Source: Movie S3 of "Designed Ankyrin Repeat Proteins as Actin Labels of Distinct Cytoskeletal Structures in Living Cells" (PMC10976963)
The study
The authors select small synthetic proteins, DARPins, that bind actin, express them as fluorescent fusions in living cells, and compare where the different DARPins are found.

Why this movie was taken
It is one of a pair filming two DARPins in cells on soft substrate; the other movie shows DARPin 1784_A7. Earlier work reported that U2OS cells on soft silicone do not polarize and form several lamellipodia around their perimeter. Here, human osteosarcoma U2OS cells transiently express mEGFP-DARPin 2356_E5 and were seeded for 3 h on fibronectin-coated soft silicone elastomer. Live confocal time-lapse. Left column: fluorescence, apparently the mEGFP-DARPin in a black-red-yellow-white intensity scale (colour scale not explained); middle: apparently transmitted light; right: overlay. Top row: whole cell, scale bars 10 µm; bottom row: apparently an enlarged part of the cell edge, without its own scale bar. Printed clock 0 to 29 min, 60 frames, so about 30 s apart (interval not stated).

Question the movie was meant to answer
Where in the cell is the DARPin signal, including at the cell edge, and does this change as the edge moves?

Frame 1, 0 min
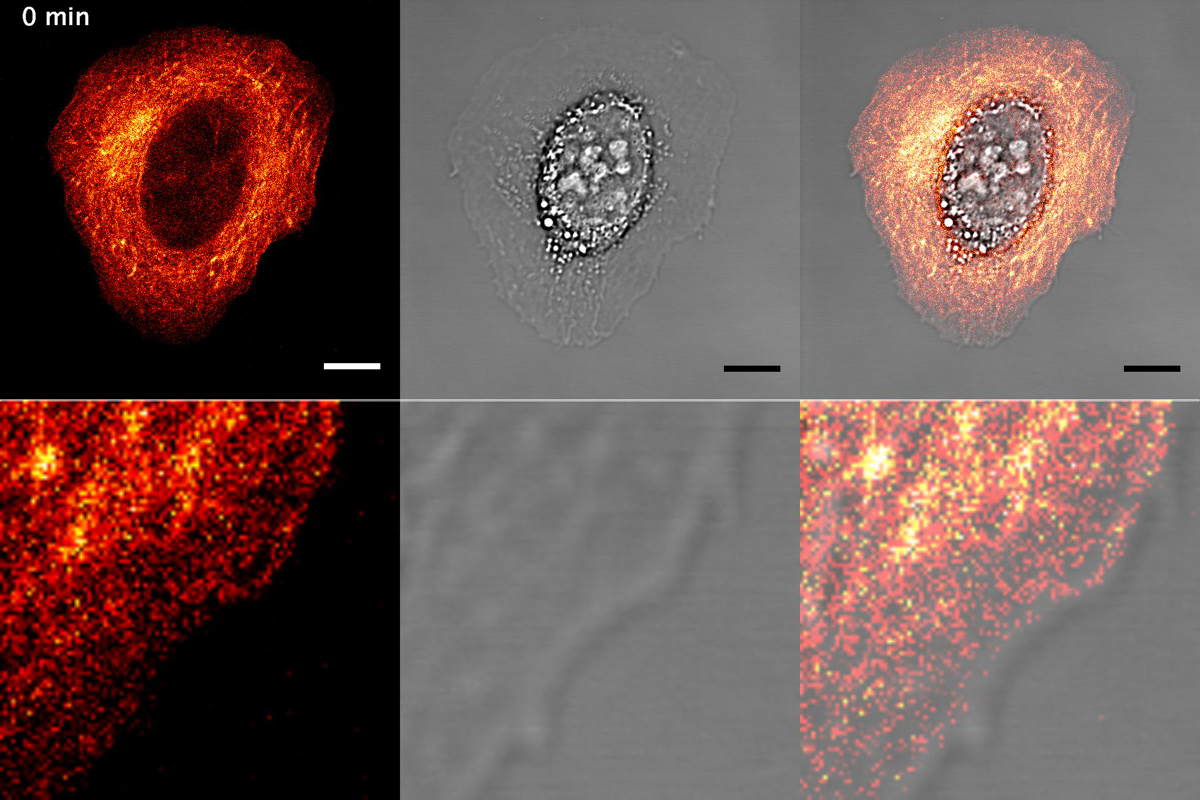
This U2OS cell has spread on fibronectin over soft silicone and has no clear front or rear: a broad, thin skirt of cytoplasm surrounds a central nucleus with prominent nucleoli and a collar of granules or vesicles. In spreading cells generally, integrins grip fibronectin while Arp2/3-driven branched actin pushes lamellipodia outward. Behind them, myosin II organizes actin into bundles and arcs, and retrograde flow carries filaments inward. The edge advances where polymerization outpaces flow and retracts where it does not.

mEGFP-DARPin 2356_E5 reports where this binder accumulates, which need not match total actin. The movie asks whether it joins the actin of a moving edge or favours other networks. At present it is strongest in the inner cytoplasm, where fine fibres, many curving around the nucleus, stand out from a diffuse haze that is probably partly unbound probe. The nucleus is much dimmer, so little of the probe is inside it.

Toward the periphery the signal weakens, and at the enlarged concave edge it is sparse, with only a faint, broken rim along one stretch. The thinness of the lamella could account for some of this fall-off. One frame cannot show which edge segments are protruding.

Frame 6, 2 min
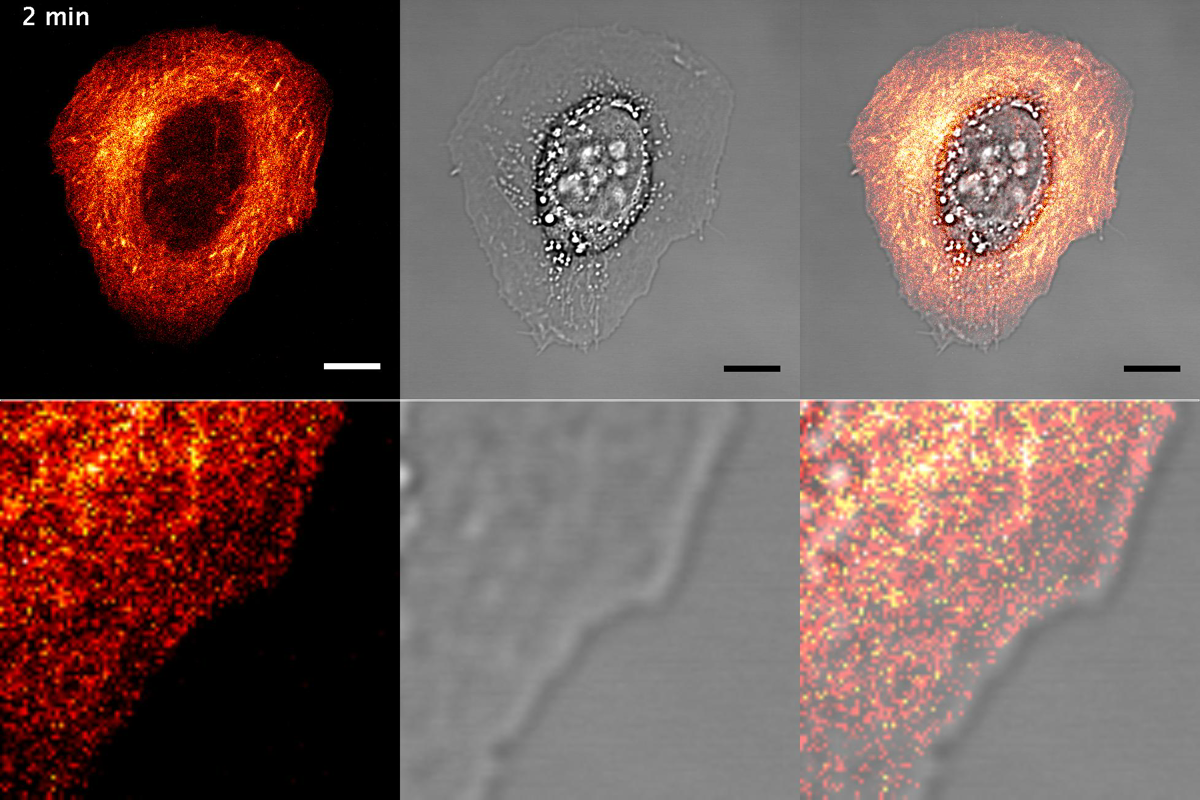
The cell tests its border locally without travelling. At the enlarged edge, the concave stretch fills out over about the first minute, almost straightening the margin, and by 2 min it has drawn back to nearly its starting contour. This brief protrusion and retraction fits polymerization first outpacing, then losing to, retrograde flow and membrane tension, though none of these is measured here.

The DARPin-labelled cytoplasm advances and retreats with the membrane, but no strong band forms along the protruding stretch. The thin rim is clearest midway, on the neighbouring convex stretch, and weaker by 2 min, so a slight, transient enrichment or a small ruffle could explain it.

Behind the edge, a short DARPin-positive fibre holds its place for roughly the last minute while the margin shifts, suggesting a stable, perhaps adhesion-anchored bundle. Similar streaks look crisper elsewhere, and fine spikes now show at the opposite margin with little DARPin signal; a focus shift may contribute to both.

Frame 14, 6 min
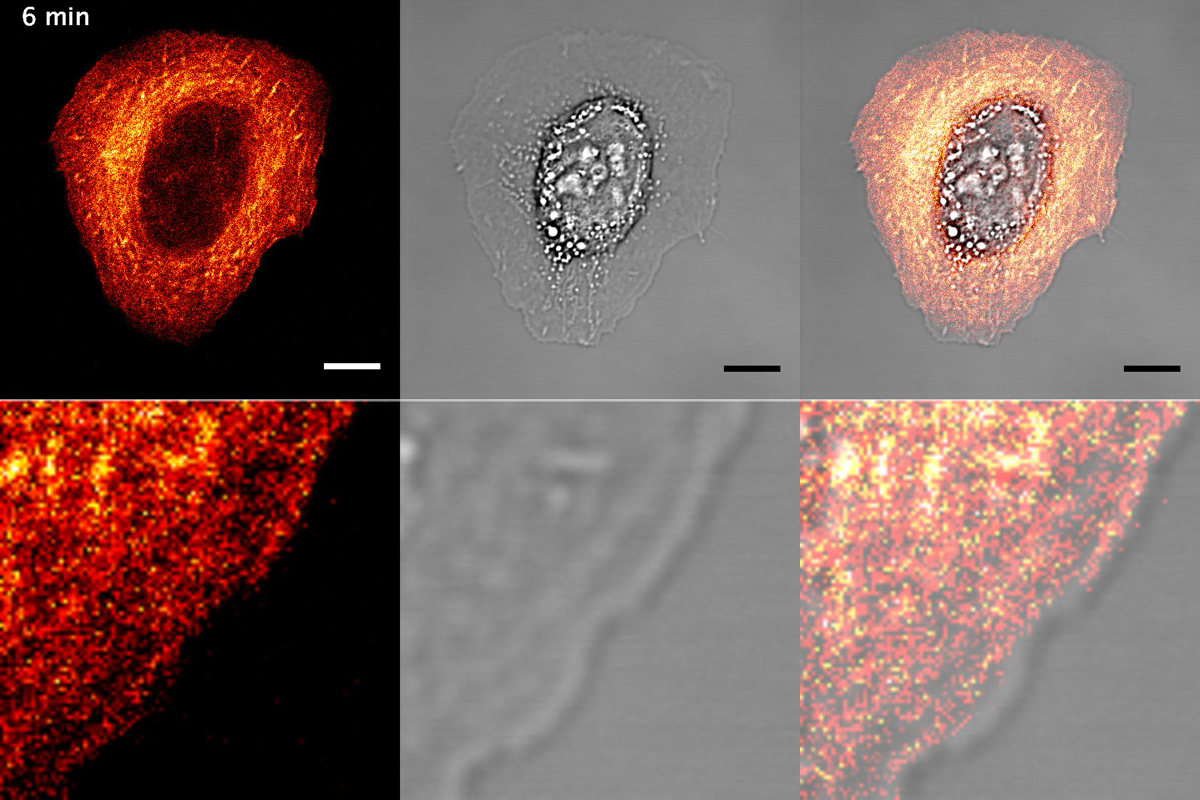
The cell keeps cycling its edge rather than committing to a direction. At the enlarged margin, the concave stretch fills in again by about 4 min, re-forms with a short spike at its neighbouring corner, and by 6 min the spike is gone and the adjacent lower stretch has bulged out by about 0.4 µm in 30 s as a thin lobe. The repeat supports locally shifting competition between polymerization and retraction. Spread area changes little, although the broad end has drawn back by up to about 1 µm.

The new lobe's outermost strip carries little DARPin signal, whereas a faint rim persists along the upper stretch, which does not advance. Thinness alone is a weak explanation: in the study's companion movie, DARPin 1784_A7 marks equally thin lamellipodia with a strong continuous band. 2356_E5 can also be found in lamellipodia once actin is arrested by drugs, according to the study's supplement, so it probably exchanges too slowly to load onto filaments that soon flow rearward, rather than being unable to bind them.

Behind the edge, the short DARPin-positive fibre remains nearly in place until about 6 min, when its outer part is less distinct, while neighbouring streaks sharpen. That suggests bundles outlasting the edge cycles, with some remodelling or a small focus change.

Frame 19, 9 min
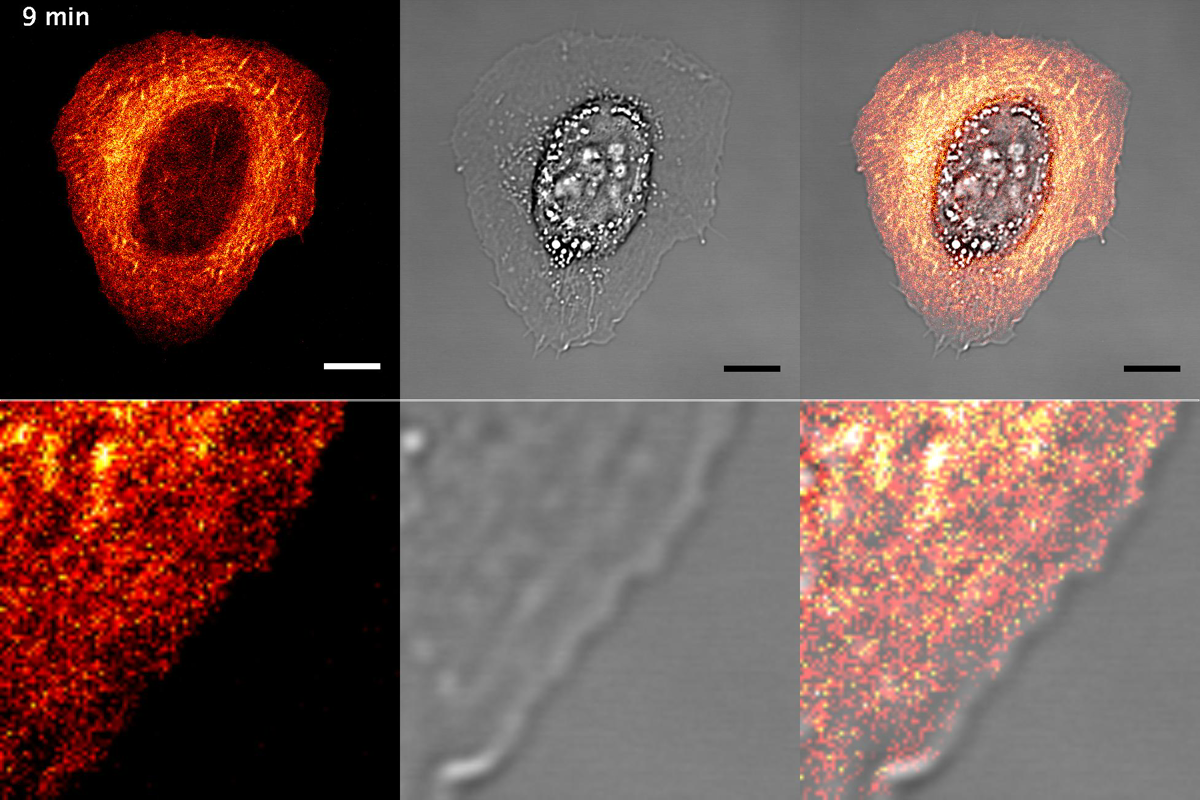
The cell keeps cycling its margin. In the enlarged region, the thin lobe seen at 6 min draws back within about the first minute, largely removing its DARPin-poor outer strip. The neighbouring corner then sharpens into a spike around 7 to 8 min as the stretch below turns concave, and by 9 min it has blunted and the margin is nearly straight. Recurrence near one corner suggests a local anchor, perhaps an adhesion or small actin bundle, with membrane retracting on either side.

A faint DARPin rim appears briefly along the lower stretch at about 7 min, after the lobe has withdrawn, and no continuous rim is evident by 9 min. This could mean filaments condensed during retraction, or simply thicker cytoplasm. At 9 min, a high-contrast fold in transmitted light, probably a ruffle, has little DARPin signal at this edge. Folds on the shoulder of the broad end, by contrast, coincide with slightly more signal than cytoplasm at the same depth from the margin, as expected where membrane and cytoplasm double up.

Short DARPin-positive streaks behind the enlarged edge stay nearly in place, supporting bundles that outlast these cycles. Those at the broad end instead slide inward, one by nearly 2 µm since 2 min, as the margin there withdraws.

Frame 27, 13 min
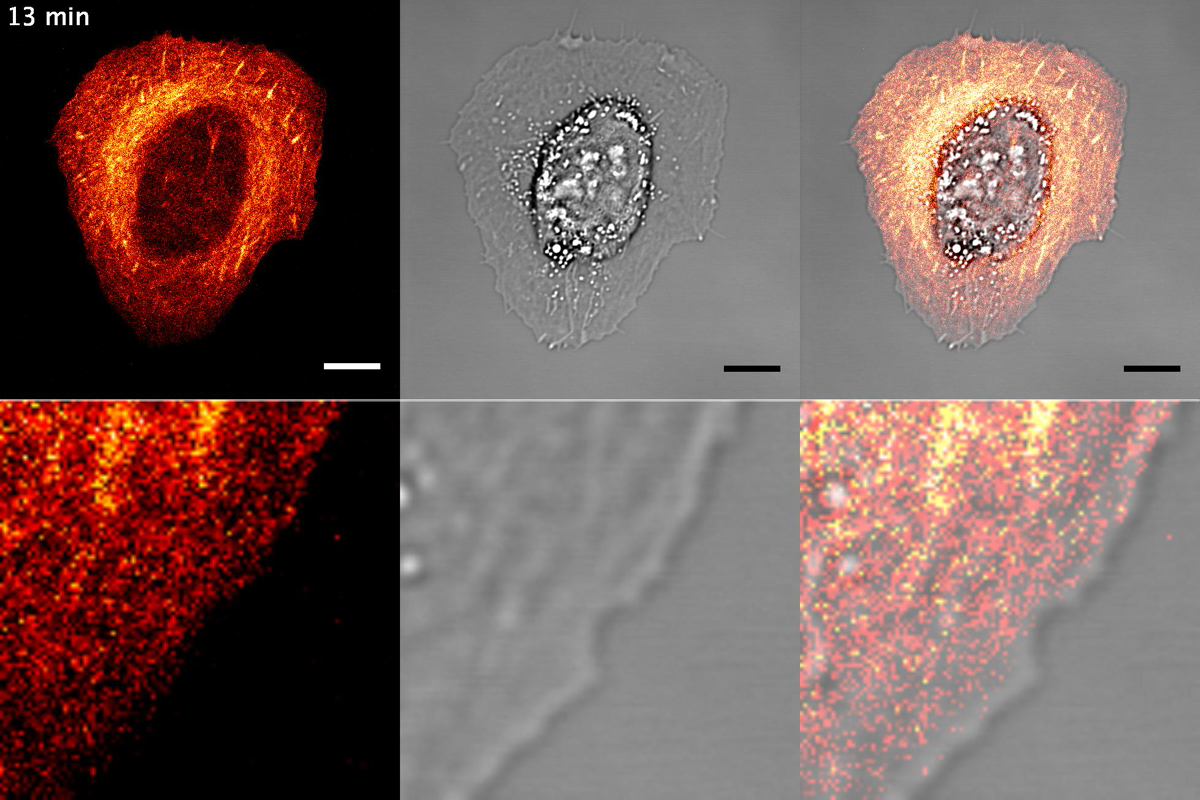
The cell folds part of its margin back and then pushes the same region out again. The fold seen at the lower enlarged edge at 9 min moves inward and disappears by about 11 min, as expected of a ruffle carried rearward by retrograde flow. It never carries a strong DARPin band.

The lower stretch is concave around 10 min, refills, and by 13 min bulges below the recurring corner as a thin lobe whose outer strip is again DARPin-poor. This repeats the 6 min pattern and supports weak marking of fresh protrusions, probably because 2356_E5 loads slowly onto new filaments. Faint rims come and go between protrusions.

DARPin instead concentrates in short radial streaks behind the edge, several now crisper across the broad end, and in a forked fibre over or under the nucleus. The enlarged region's streaks stay nearly in place, suggesting adhesion-linked bundles. At the broad end the streaks creep inward at roughly 0.1 to 0.2 µm/min together with the margin, while the nucleus shifts toward the narrow end. This fits slowly sliding bundles under contraction of that side, although the crispness could partly reflect focus.

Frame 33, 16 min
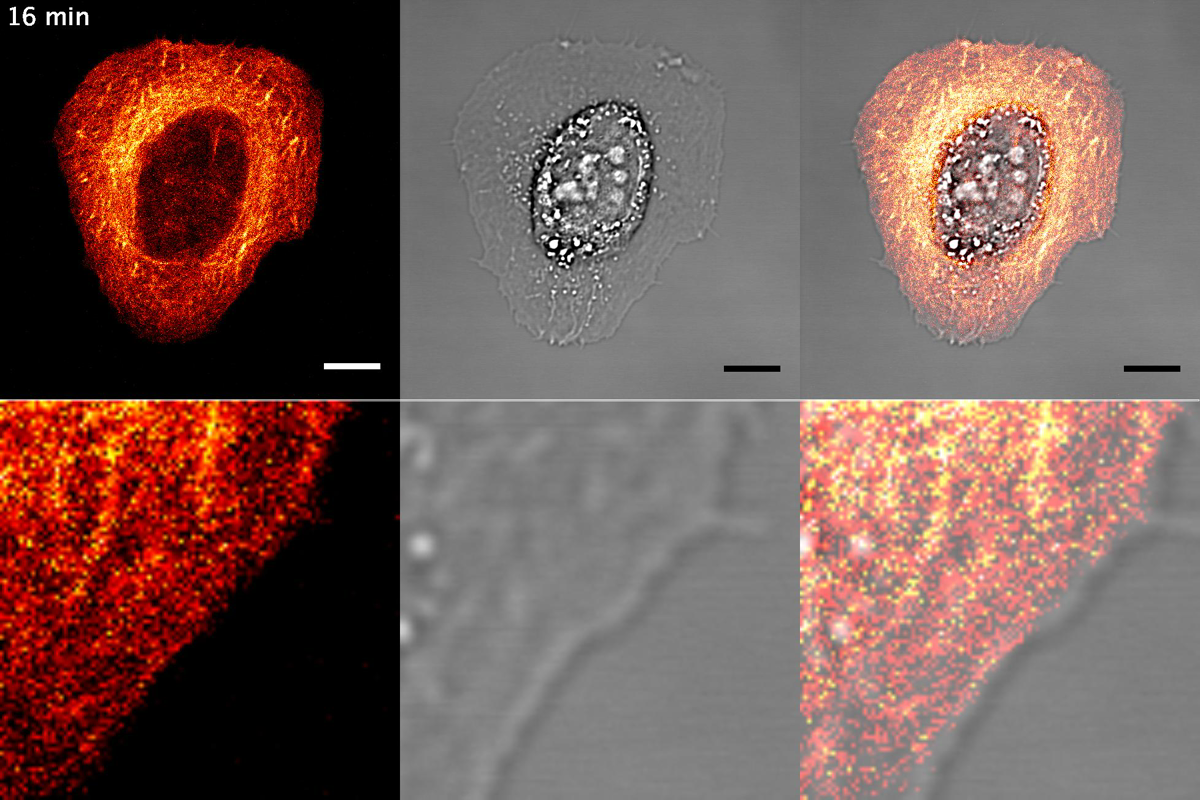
The cell retracts its recent lobe and then sends out spikes from the margin. In the enlarged region, the lobe first broadens into a nearly smooth, convex edge by about 14 min. The lower stretch then draws back, leaving a stepped corner. A spike lengthens from this stretch by about 15 min and is gone by 16 min, when a longer one projects from the corner. Its tip lies beyond the earlier margin, so it probably grew out as a filopodium-like bundle rather than being left behind as a retraction fibre.

Neither spike carries clear DARPin signal, although thin bundles may be too faint to register. By contrast, a narrow DARPin rim runs along the upper stretch from about 13 to 16 min, more persistent than the earlier flickers. Modest enrichment at a slow-moving edge is therefore plausible, perhaps in condensed or bundled filaments.

Behind the edge, DARPin-positive streaks keep their places and appear longer and better defined by 16 min, consistent with maturing bundles or slightly better focus.

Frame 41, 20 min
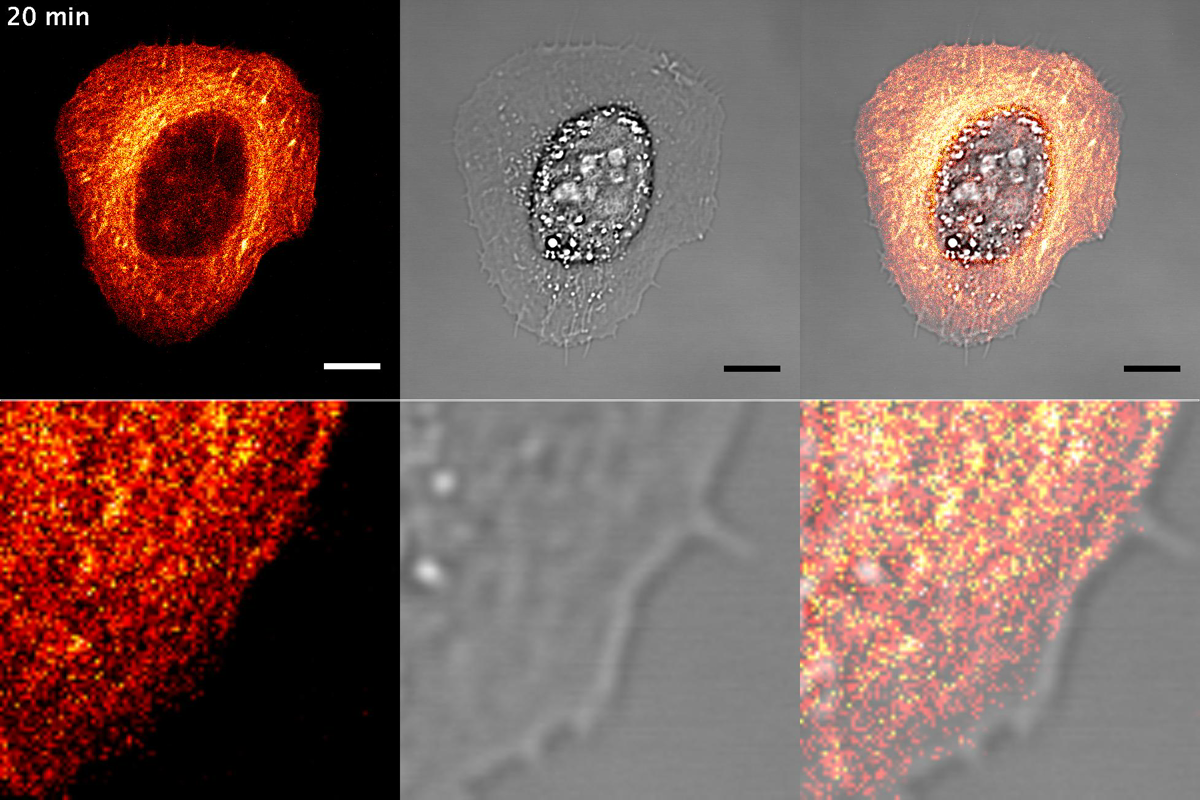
The cell runs through further protrusions at the enlarged margin, and the last of them travels along the edge. The lower stretch first steps inward as the 16 min spike shortens, then refills by about 17 min into a smooth lobe with a DARPin-poor outer strip, and draws back into a stepped contour by about 18 min. The protruding corner with its spikes then shifts sideways toward the narrow end, about 5 µm in 1.5 min, and by 20 min it forms a lobe low on the margin. Such lateral spread fits lamellipodial actin assembly passing from one edge segment to the next. A new spike projects near the former corner, so a local adhesion may remain there as well.

A DARPin rim follows the drawn-back stretch around 18 min and at 20 min runs along the upper stretch and around the corner, behind the travelling protrusion, whose own outer strip is nearly unlabelled. This fits 2356_E5 remaining on older or compacted filaments at slow or retracting edges better than on fresh lamellipodial actin, though thicker cytoplasm there remains possible. The spikes still carry little signal.

Radial streaks remain across the cell, but those in the enlarged region are more broken by 20 min, so the steady maturation I suggested earlier is not supported there.

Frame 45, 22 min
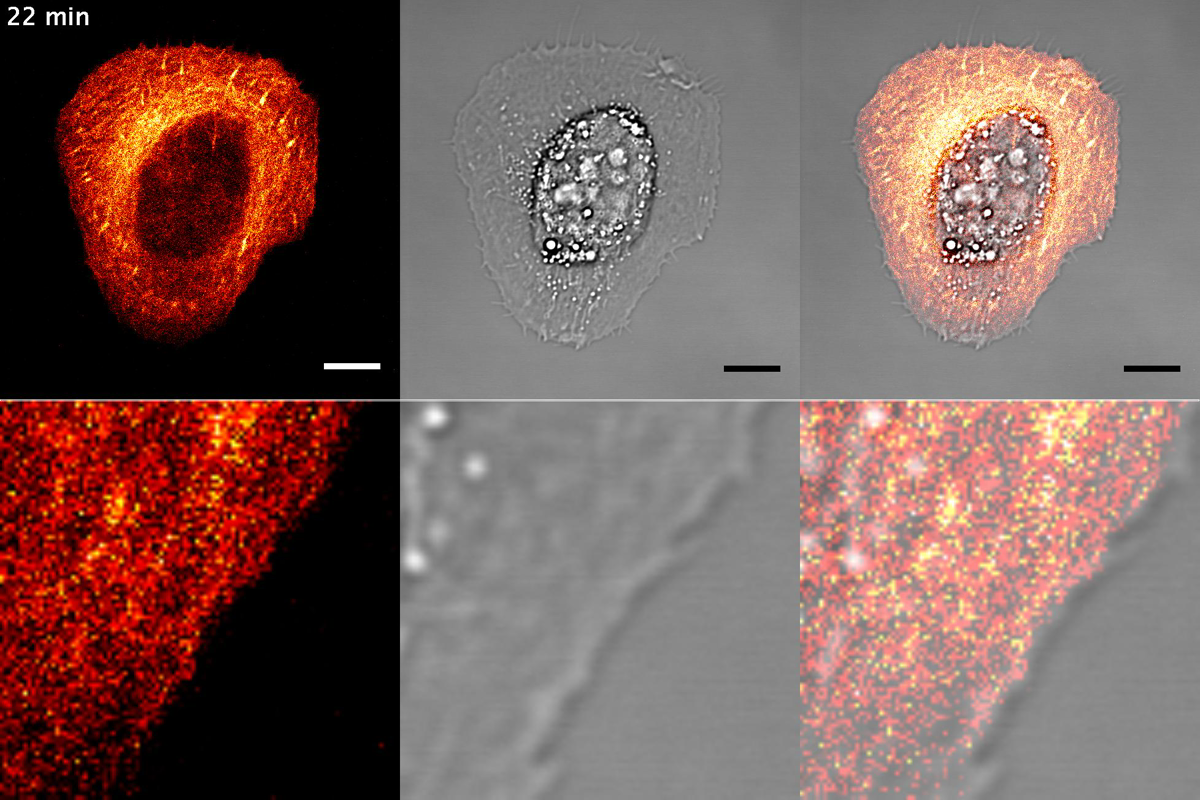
The cell finishes one travelling protrusion and smooths out the recurring corner. Within about 30 s the lobe reaches the lowest part of the enlarged margin while the middle draws back, leaving the corner and its spike projecting. The middle then fills by about 21 min with a second short spike, the lowest stretch withdraws by about 0.6 µm, and by 22 min both spikes have gone and the margin is nearly straight. The corner is therefore not a fixed shape: any adhesion there may have weakened, or may persist while membrane fills in on either side.

The DARPin rim curves around the corner and into the spike's base while the middle stretch is drawn back, then fades there as it refills. At the lowest stretch the signal does the reverse, reaching the margin as that edge retracts. Together these link 2356_E5 to older or compacted filaments at withdrawing edges, although thicker cytoplasm could look the same. The signal at the base also qualifies my earlier description of unlabelled spikes; their outer parts remain faint.

Short DARPin streaks behind the edge outlast the cycle, and radial streaks look crisper across the broad end, so the broken appearance at 20 min was probably partly focus or noise.

